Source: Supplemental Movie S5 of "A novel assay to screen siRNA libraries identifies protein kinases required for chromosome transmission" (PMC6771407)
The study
The authors put a GFP-expressing, nonessential human artificial chromosome into human HT1080 fibrosarcoma cells, knock down genes (mainly protein kinases) with siRNA, and use loss of GFP as a readout of loss of that chromosome. Selected genes are then studied further in HT1080 and in nontransformed retinal pigmented epithelial (RPE) cells.

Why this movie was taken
It is one of a set of live-imaging movies, made to follow cells over time after siRNA knockdown of individual kinases, as a complement to fixed and stained cells. Here the target is IRAK1, a kinase. There is one greyscale panel; the signal looks like a DNA or chromatin label, but the marker is not named in the available text. The cell line is also not stated (RPE or HT1080 are likely). Frame interval, total duration and scale are not given, and no clock is printed.

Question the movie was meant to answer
How do cells treated with IRAK1 siRNA go through mitosis, and what do their chromosomes and nuclei look like during and after division?

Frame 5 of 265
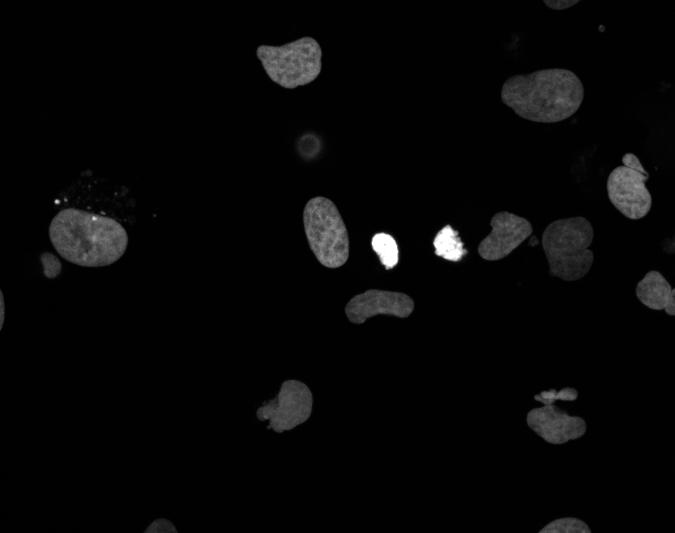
These are cultured human cells seen through what is probably a chromatin label, so nuclei and chromosomes show while spindles and cell borders do not. In a normal division, chromatin condenses, the nuclear envelope breaks down, and kinetochores attach sister chromatids to spindle microtubules. The checkpoint delays anaphase until every kinetochore is attached, then each daughter rebuilds one smooth nucleus around a complete set. A chromosome left outside the main mass can acquire its own envelope as a micronucleus. The experiment asks whether this process holds up when siRNA depletes IRAK1, a kinase best known from innate immune signalling.

Most cells are in interphase, with decondensed, textured chromatin, but many of their nuclei are abnormal. One large nucleus has a micronucleus that first touches it and then lies apart, another lies next to a chain of small chromatin bodies, and several are lobed or notched. In the paper's negative-control movie nearly all nuclei are smooth ovals, so these shapes are unusual. They may record earlier faulty divisions or a weak envelope, but nothing here shows that IRAK1 loss caused them.

Two compact, very bright masses are sister chromosome sets late in anaphase. They first face each other as parallel, ragged bars with arms trailing into the gap, then compact, with no bridge or detached laggard visible. The checkpoint was therefore probably satisfied and separase cut cohesin.

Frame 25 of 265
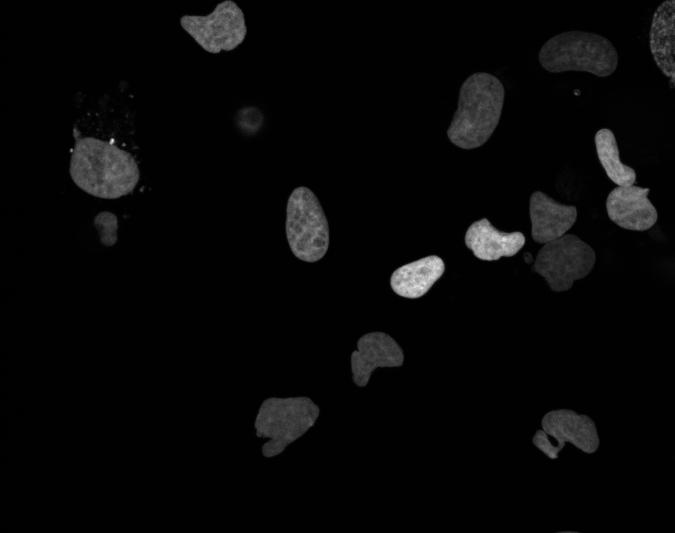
The two sister chromosome sets complete mitotic exit. They dim and enlarge together, fastest at first, and gain the mottled texture of interphase chromatin, so both are now early G1 nuclei, still brighter and denser than their neighbours. Underneath, falling Cdk1 activity probably lets condensin-compacted chromatin relax while a new envelope forms and nuclear import swells the nucleus. The hollow that briefly opened on the outer side of one set fits chromatin curved around its spindle pole.

No bridge or separate fragment is visible between the daughters, but one is a smooth oval and the other becomes indented and lobed, so lobing can arise without a visible lagging chromosome.

At the upper-right edge another large nucleus, only partly in the field, turns coarsely granular, probably as its chromatin condenses in prophase.

Several interphase nuclei also bend or round up without dividing, which weakens my reading of lobes as records of faulty mitosis. The detached micronucleus persists and now looks two-parted, a stronger sign of past missegregation.

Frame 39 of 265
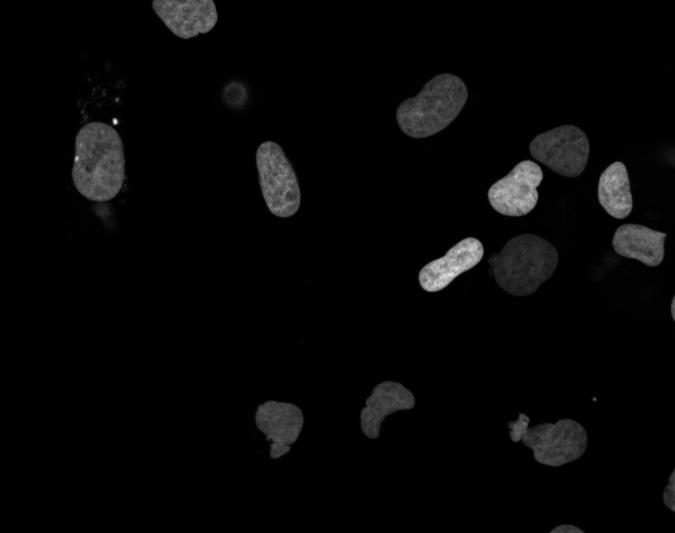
No cell divides in this interval, and the system mainly shows how deformable these interphase nuclei are. The two early G1 sisters stay bright but keep remodelling: the smooth oval one lengthens and develops a waist, while its indented sister folds into two broad, joined lobes. Their shape difference was therefore not fixed at mitotic exit. A neighbouring nucleus goes from dumbbell to teardrop to a compact form as it moves, without condensing, probably because cytoskeletal forces squeeze it during migration. A soft lamina could exaggerate this, but nothing here tests that.

Not every irregularity smooths out. One nucleus with a looped lobe ends with a cluster of small chromatin lobes joined by a narrow neck, and the large dim nucleus rounds up yet keeps a small bud. These fit weak envelope regions or chromatin left from an earlier faulty division.

The detached micronucleus fades to a blur beside its main nucleus. Leaving focus is likeliest, though chromatin loss is possible, so its persistence is no longer certain.

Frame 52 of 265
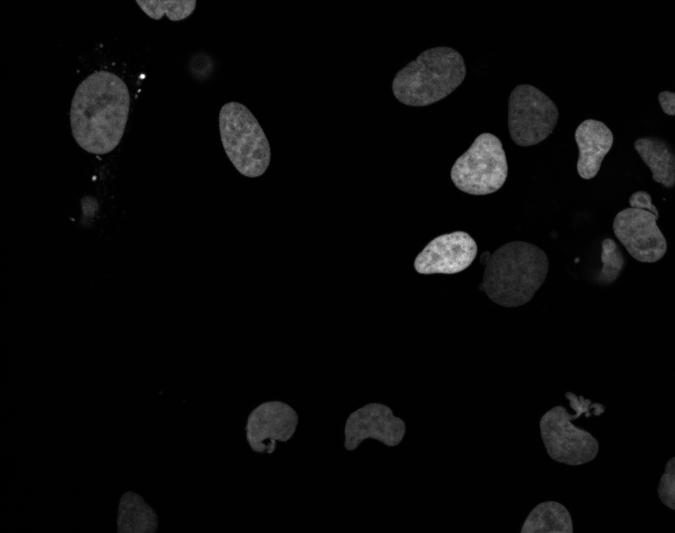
No cell divides here, and the clearest event is an interphase nucleus remaking itself. The blocky nucleus beside the early G1 pair pushes out a lobe, which lengthens and folds back along its edge, ending as a small bud on a narrow junction. The chromatin never condenses, so bud-like bodies can form without a fresh mitotic error. Cytoskeletal pulling on a weak patch of lamina is a plausible cause, though a pre-existing lobe may simply have unfolded.

The two G1 sisters go the other way: the waist and the cleft smooth away, probably as their envelopes fill out, so early lobing was transient in both. The nucleus with the chromatin cluster does not recover; its small lobes spread apart on a thin neck while the main body bends.

Beneath the large nucleus ringed by granules, the blurred body sharpens again. If this is the earlier micronucleus, it had left focus rather than lost its chromatin.

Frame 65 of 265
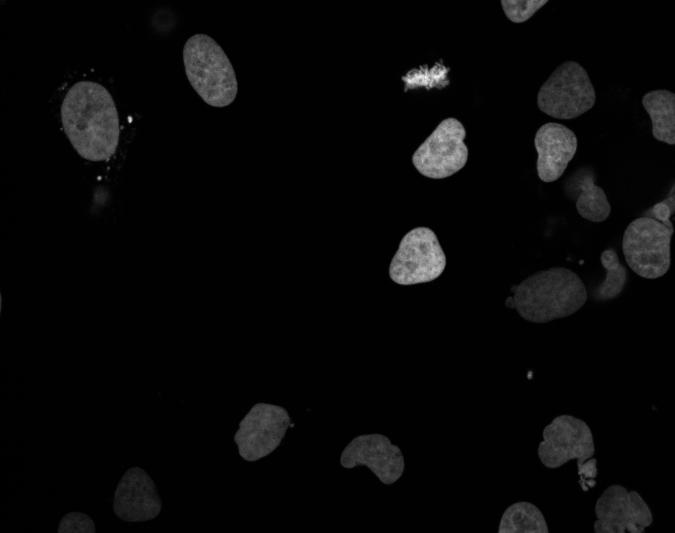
A cell has entered mitosis, the first entry we can follow from interphase. The smooth oval nucleus above the G1 pair turns granular as its chromatin condenses, probably through condensin as Cdk1 activity rises. Its chromosomes then form an open rosette, arms outward, suggesting that the nuclear envelope has broken down and chromosomes are arranging around a young spindle. They soon reach a compact plate, now seen edge-on, probably because the spindle turned.

The plate holds in the last frames without anaphase. This is too brief to call an arrest, since the checkpoint normally keeps cohesin in place until all kinetochores attach. No chromosome is visible away from the plate, so congression looks efficient here, though one focal plane could miss a stray.

Interphase nuclei keep deforming: the hooked lobe of one closes up, while the chromatin cluster swings around its nucleus but stays attached. The upper G1 sister becomes notched again, so its earlier smoothing was not a final settling.

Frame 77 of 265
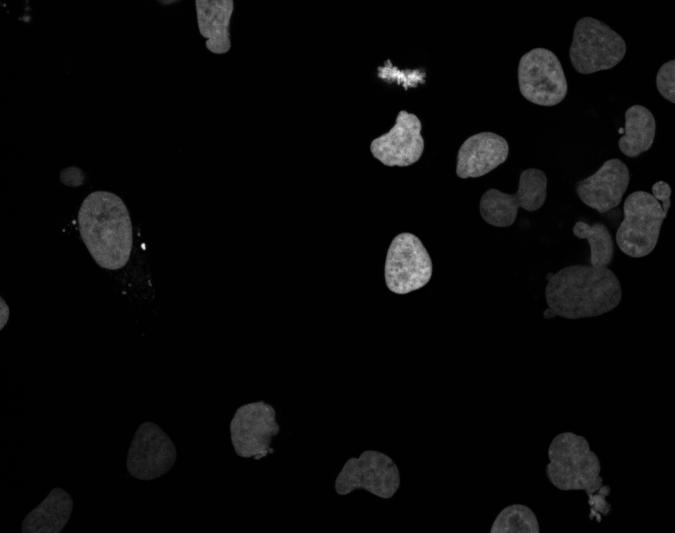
The mitotic cell stays in metaphase throughout. Its chromosomes remain in one plate with ragged arms, and none is visible away from it, while the plate rocks from one tilt to the opposite. Astral microtubules pulled by cortical dynein are the likely cause, so the spindle seems active. Anaphase has not begun 16 frames after the chromosomes opened into a rosette. In the paper's negative-control movie, six mitoses took 5 to 10 frames from that stage to anaphase. The wait is therefore probably long, perhaps because the checkpoint still senses an unattached kinetochore, but only if both movies share a frame interval, which is not stated.

Near the G1 pair, a dim nucleus with one blurred part resolves into two similar lobes joined by a thin neck. Its chromatin never condenses, so this is not a division; probably the hidden lobe came into focus, though stretching may contribute. The join could be an incompletely separated nucleus from an earlier mitosis. Bright compact bodies appear beside it and vanish, perhaps debris from a dead cell.

The upper G1 sister grows more concave while the lower becomes a smooth oval. The attached chromatin cluster still does not resolve.

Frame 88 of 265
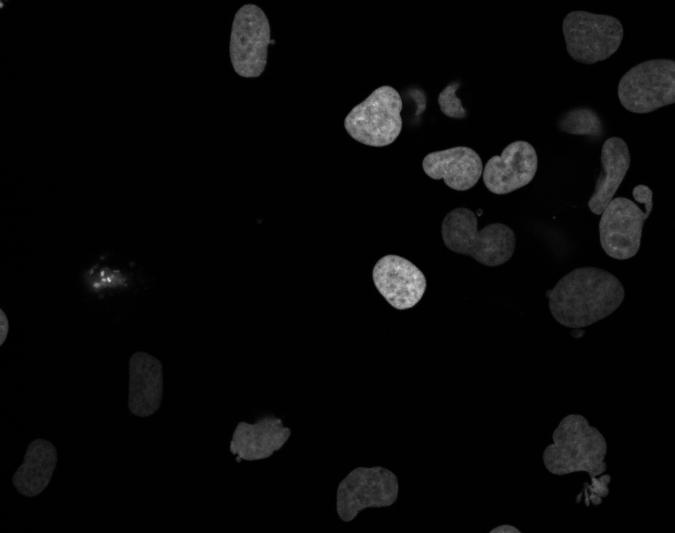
The metaphase cell divides, so its wait was not a permanent arrest. The plate turns face-on, then about 20 frames after the rosette a ragged set sits against the upper G1 sister while a second, blurred mass lies on its far side. This is probably anaphase tilted out of the focal plane, following checkpoint satisfaction and cohesin cleavage by separase. Both sets leave focus, then return as crescents whose hollows face away from each other, as expected of telophase chromosomes curved around opposite spindle poles. With half the separation out of focus, lagging chromosomes or a bridge could have been missed.

The large granule-ringed nucleus enters mitosis meanwhile. It rounds and turns coarsely granular, then its smooth outline breaks into separate condensed clumps, suggesting envelope breakdown. By the end bright specks and a haze remain, probably clustered granules beneath chromosomes lifted by cell rounding; mitotic death cannot yet be excluded. Its micronucleus blurs over the same frames but stays faintly visible beside the clumps, so it probably left focus first, rather than dispersing at envelope breakdown.

The two-lobed nucleus draws together across a wider junction, supporting one continuous nucleus.

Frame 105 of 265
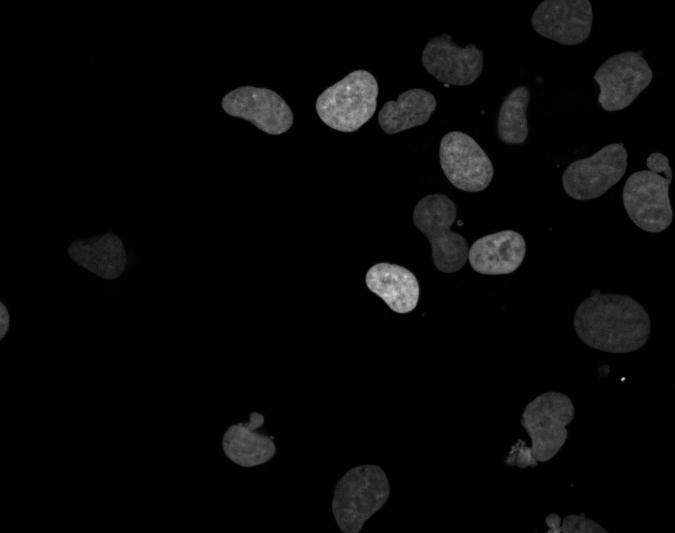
The division is now confirmed: both crescents swell into dim, textured early G1 nuclei as chromatin decondenses and, probably, import refills new envelopes. Most of the swelling comes early. One daughter becomes bean-shaped and then two-lobed; the other is ragged at first and rounds up around a deep notch. No bridge joins them, but a tiny body travels with the notched one, either a chromatin fragment or debris. This is a second mitosis here whose products are misshapen without a visible lagging chromosome, though its anaphase was only partly seen.

The granule-ringed cell probably reaches metaphase. Its haze and specks gather into a blurred bar about as long as the first cell's edge-on plate, then fade, with one bright flash over a neighbouring nucleus. The chromosomes therefore seem intact but drift through and above the focal plane, which makes mitotic death less likely; anaphase is not visible. The smooth nucleus now at its site is an interphase neighbour that migrated in, not a daughter.

Elsewhere, two notched nuclei between the older G1 sisters smooth into ovals as they move apart, while a lower nucleus shows, loses and regains a stalked bud without condensing. The chromatin cluster stays attached and persists, unlike these reversible shapes.

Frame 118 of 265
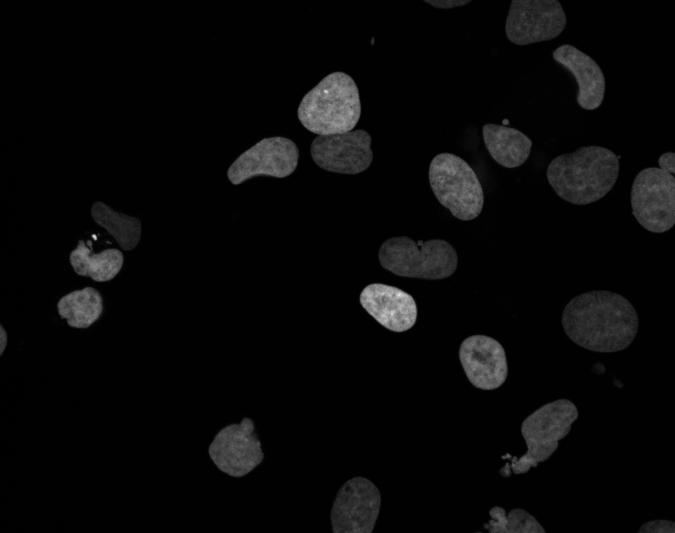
The granule-ringed cell has almost certainly completed mitosis, making mitotic death unlikely. Two chromatin masses come into focus at its site as blurs, then sharpen into separate, irregular nuclei. The returning bright granules lie against one of them, which ties the pair to that cell. Rounding probably lifted the chromosomes above focus, and the daughters sank back as they respread; anaphase was therefore missed. One daughter is knobbly. The other first appears as separate patches, then as one deeply cleft nucleus around the granules, perhaps because its envelope formed around an obstacle or scattered chromosomes. Its ragged edge could hide micronuclei.

The two-lobed interphase nucleus shortens and its neck broadens until only a notch remains, again without condensation, so the lobes share one deformable nucleus. The stalked bud comes and goes again, while the chromatin cluster stays attached through a stretched extension.

A speck below the notched nucleus, probably the tiny body noted earlier, is left behind as that nucleus migrates away, which favours debris over a micronucleus.

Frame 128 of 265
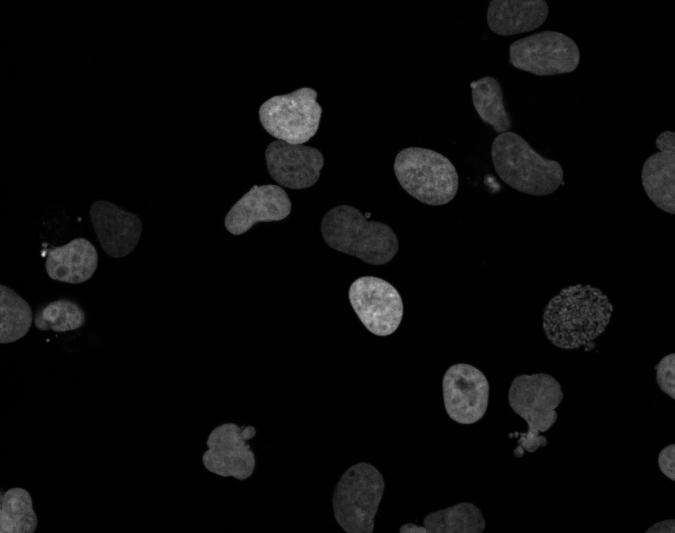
A third cell is entering mitosis: the large, dim, rounded nucleus above the one carrying the chromatin cluster. Its chromatin stays nearly even, then breaks into dense granules within the last couple of frames, probably through condensin compaction as Cdk1 activity rises. The chromosomes still fill a round territory, so this looks like late prophase, and envelope breakdown cannot be judged. A small body now touches its edge; it could be a micronucleus or the nearby debris.

The granule-ringed cell's daughters diverge. The cleft one rounds up and shows dark holes, probably nucleoli, so its cleft was mostly transient. Its sister becomes segmented, then two overlapping lobes, and ends smaller with a bright inner ring; folding is likely, though early death is possible.

The two-lobed nucleus keeps its waist, and the tiny body at its notch travels with it, favouring a bud or micronucleus. The chromatin cluster remains attached on a narrowing neck, while a bean-shaped neighbour fills out and an oval one bends.

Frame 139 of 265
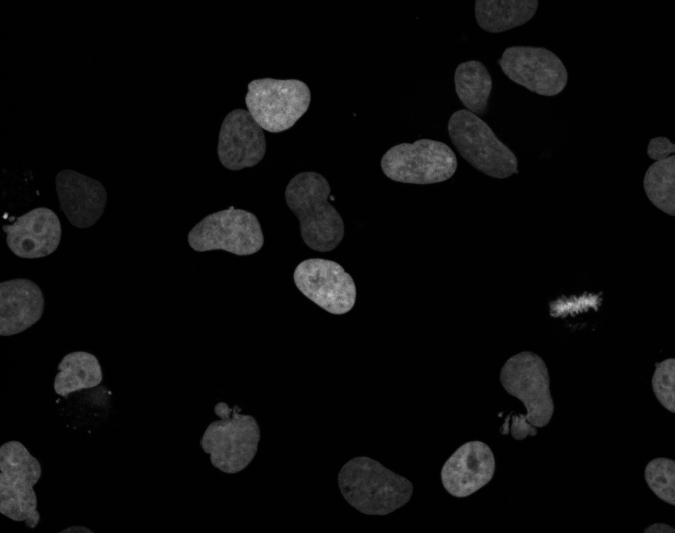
The third cell completes prometaphase quickly and then holds in metaphase. Its late-prophase granules open into a ragged rosette almost at once, so the envelope has very probably broken down. Microtubule capture and kinesin motors probably then gather the chromosomes into a plate, which is narrow soon afterwards. The edge-on plate swings toward the opposite tilt, again suggesting an active spindle, without reaching anaphase. Faint specks remain beside it; they are much dimmer than the chromosomes, so debris is likelier than whole unaligned chromosomes, although remnants of the body that touched the prophase nucleus remain possible.

The smaller daughter of the granule-ringed cell now looks viable, weakening my suggestion of early death. It unfolds into a textured nucleus with nucleolus-like holes, curved around a granular patch that may have molded it.

The two-lobed nucleus narrows at its waist again, so its joining was reversible. The stalked bud also disappears and returns, whereas the chromatin cluster spreads into finger-like pieces yet stays attached.

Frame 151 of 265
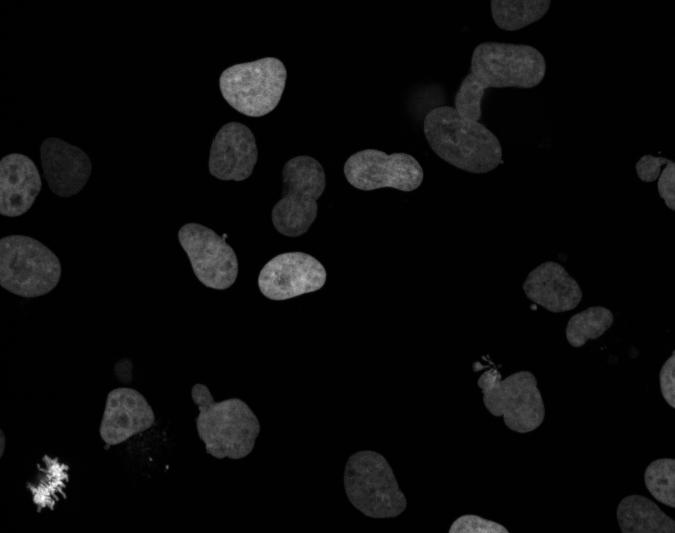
The third cell's metaphase ends in anaphase 12 frames after its rosette, the first time here that a plate is seen splitting in focus, so its checkpoint was probably satisfied and separase cut cohesin. A small chromatin body is left between the two ragged sister sets. It stretches toward one set, is drawn up against it during telophase, and then rounds into a tiny detached body beside that daughter. It can be followed from frame to frame, so this is probably lagging chromatin becoming a micronucleus, as lagging chromosomes and fragments do in other cells [PMC6505630]. An envelope around it is not shown, and whether it is a whole chromosome or a fragment is unknown. Fainter bodies beyond the other set were present before anaphase and look like debris. Both sister sets curve into telophase crescents, then dim and swell quickly into early G1 nuclei; the other daughter ends indented.

A fourth cell, the lobed, budded nucleus at the lower edge, condenses into granules that still fill its lobes. Its chromosomes then form a hollow ring and a ragged, gathering plate, so nuclear lobing does not prevent mitotic entry or early congression.

The tiny body at the two-lobed nucleus's notch disappears, weakening my bud or micronucleus reading. The chromatin cluster swings around its nucleus and stays attached.

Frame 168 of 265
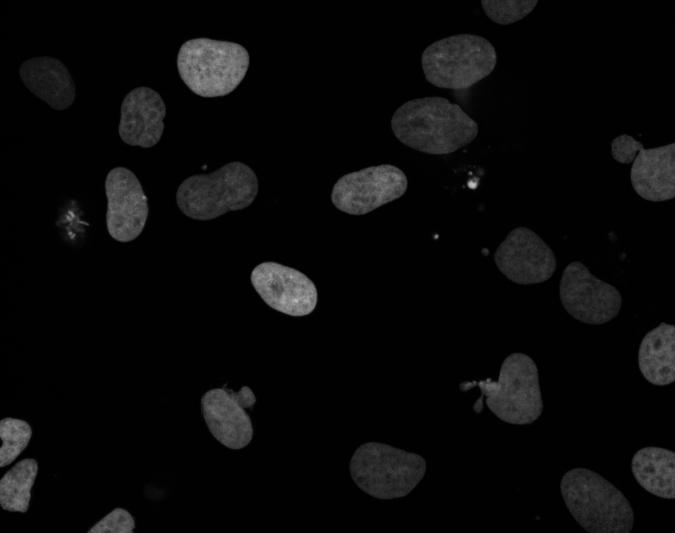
The fourth cell completes mitosis. Its plate narrows into metaphase, then two ragged sister sets separate, with no bridge or laggard visible in this plane, so the checkpoint was probably satisfied and separase cut cohesin. Telophase crescents swell quickly into early G1 nuclei, one deeply notched, so a misshapen daughter again follows an apparently clean anaphase.

A fifth cell enters mitosis to its left of the older G1 sisters: its oval nucleus rounds up, then condenses into dense granules. By the end that nucleus is gone, and a few chromosome arms appear nearby, probably its chromosomes after envelope breakdown, mostly lifted out of focus by rounding.

The tiny body beside one third-cell daughter keeps pace with that moving nucleus, strengthening the micronucleus reading. A tiny body also returns at the two-lobed nucleus's notch, so its earlier disappearance was probably a focus effect. The chromatin cluster stays attached as its fingers regroup. Bright bodies appearing near the upper nuclei could be debris from a dying cell, but no death was seen.

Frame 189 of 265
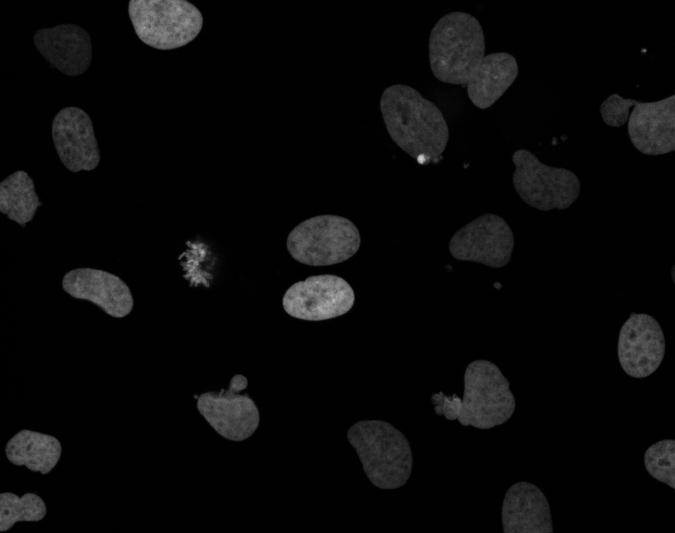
The two-lobed nucleus, the sixth to enter mitosis here, puts both lobes through it as one. Both turn granular together, then open into two adjoining chromosome rosettes, so the envelope has very probably broken down. The rosettes soon merge into one ragged, gathering plate, probably as one spindle captures all the chromosomes. This strongly supports one deformable nucleus in a single cell cycle, and an odd nuclear shape again does not block congression. Anaphase has not begun. The tiny body stays beside the rosettes, then is lost, either joining the chromosomes or leaving focus.

The fifth cell forms a plate, then two separated sets about eight frames after envelope breakdown. One leaves the field; the other swells from a compact, ragged mass into an early G1 nucleus with a spiky outline. Laggards could have been missed.

The third-cell daughter nucleus slides past its tiny body, yet the gap between them stays within about a third of a nuclear diameter, so both could still share one cytoplasm; this does not count against a micronucleus. The chromatin cluster draws together but stays attached. A second nucleus emerges beneath an upper one without condensing, so overlapping cells are likelier than division.

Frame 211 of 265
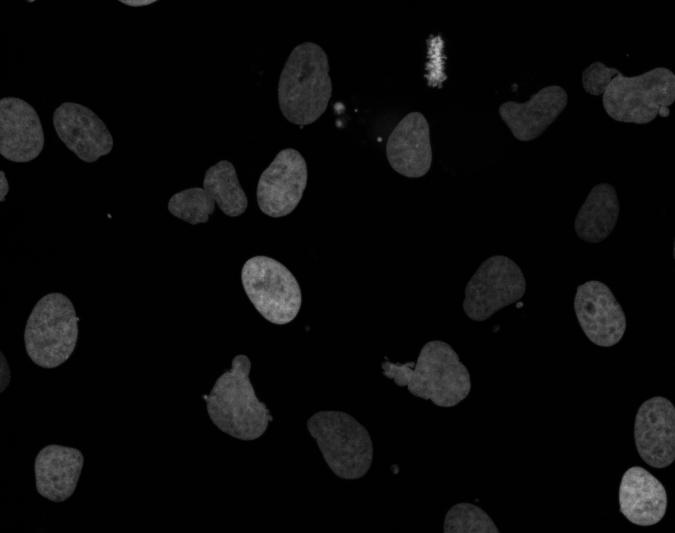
The sixth cell divides, so its two-lobed nucleus passed through mitosis as one. Its chromosomes turn into an end-on rosette while a blurred second set appears beside it; a chromatin arm trails toward that set, either a lagging arm or a brief bridge. The link is gone once both sets are sharp. One daughter forms a ring, probably chromosomes packed around the spindle axis, and its central hole shrinks as chromatin decondenses. The other starts as a smaller, cleft mass, but ends closer in size, so focus may have exaggerated the difference. Both end as dim, touching G1 nuclei.

A seventh cell, the larger nucleus of the overlapping upper pair, turns granular, then quickly gathers its chromosomes into a tight plate that holds without anaphase. Its partner stays in interphase, supporting two separate cells.

The chromatin cluster stays attached. The third-cell daughter and its tiny body close their gap again, so the body has stayed near that nucleus since anaphase, which supports a micronucleus over loose debris.

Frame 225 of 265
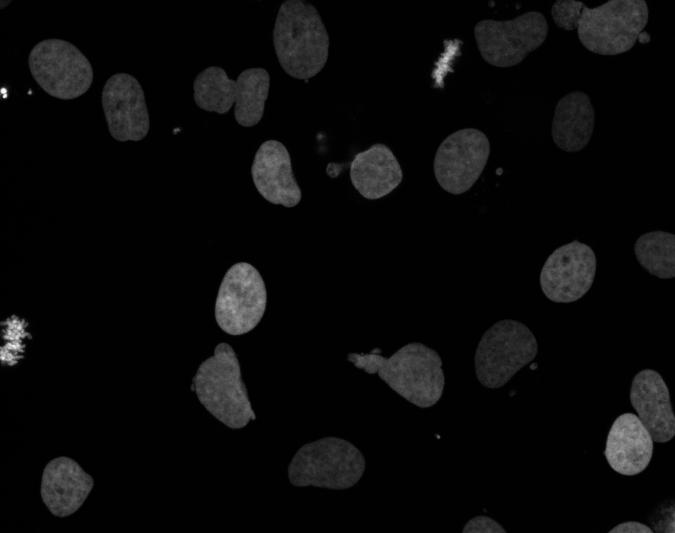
An eighth cell enters mitosis at the left edge. Its oval nucleus turns coarsely granular, probably as condensin compacts the chromatin, then within a few frames becomes a rounded cloud of separate chromosomes, so the envelope has very probably broken down. The chromosomes soon crowd into a ragged, plate-like mass, partly cut off by the field edge, so strays could be missed. The seventh cell, by contrast, stays in metaphase: its plate tilts and narrows no further, with no visible stray and no anaphase 23 frames after envelope breakdown. The first cell also waited before dividing, so this is not yet an arrest, but it is longer than the 5 to 10 frames in the paper's negative-control movie, if the frame intervals match.

A blurred nucleus beside an upper interphase nucleus sharpens into a separate round one, probably a cell settling into focus rather than a division product. A small ring-like body then appears beside it on a faint link, perhaps a bud or micronucleus.

The sixth cell's daughters overlap, then show two outlines again, still touching; completed cytokinesis cannot be judged. The chromatin cluster stays attached on a tapering stalk, and the third-cell daughter and its tiny body travel together, as a micronucleus would.

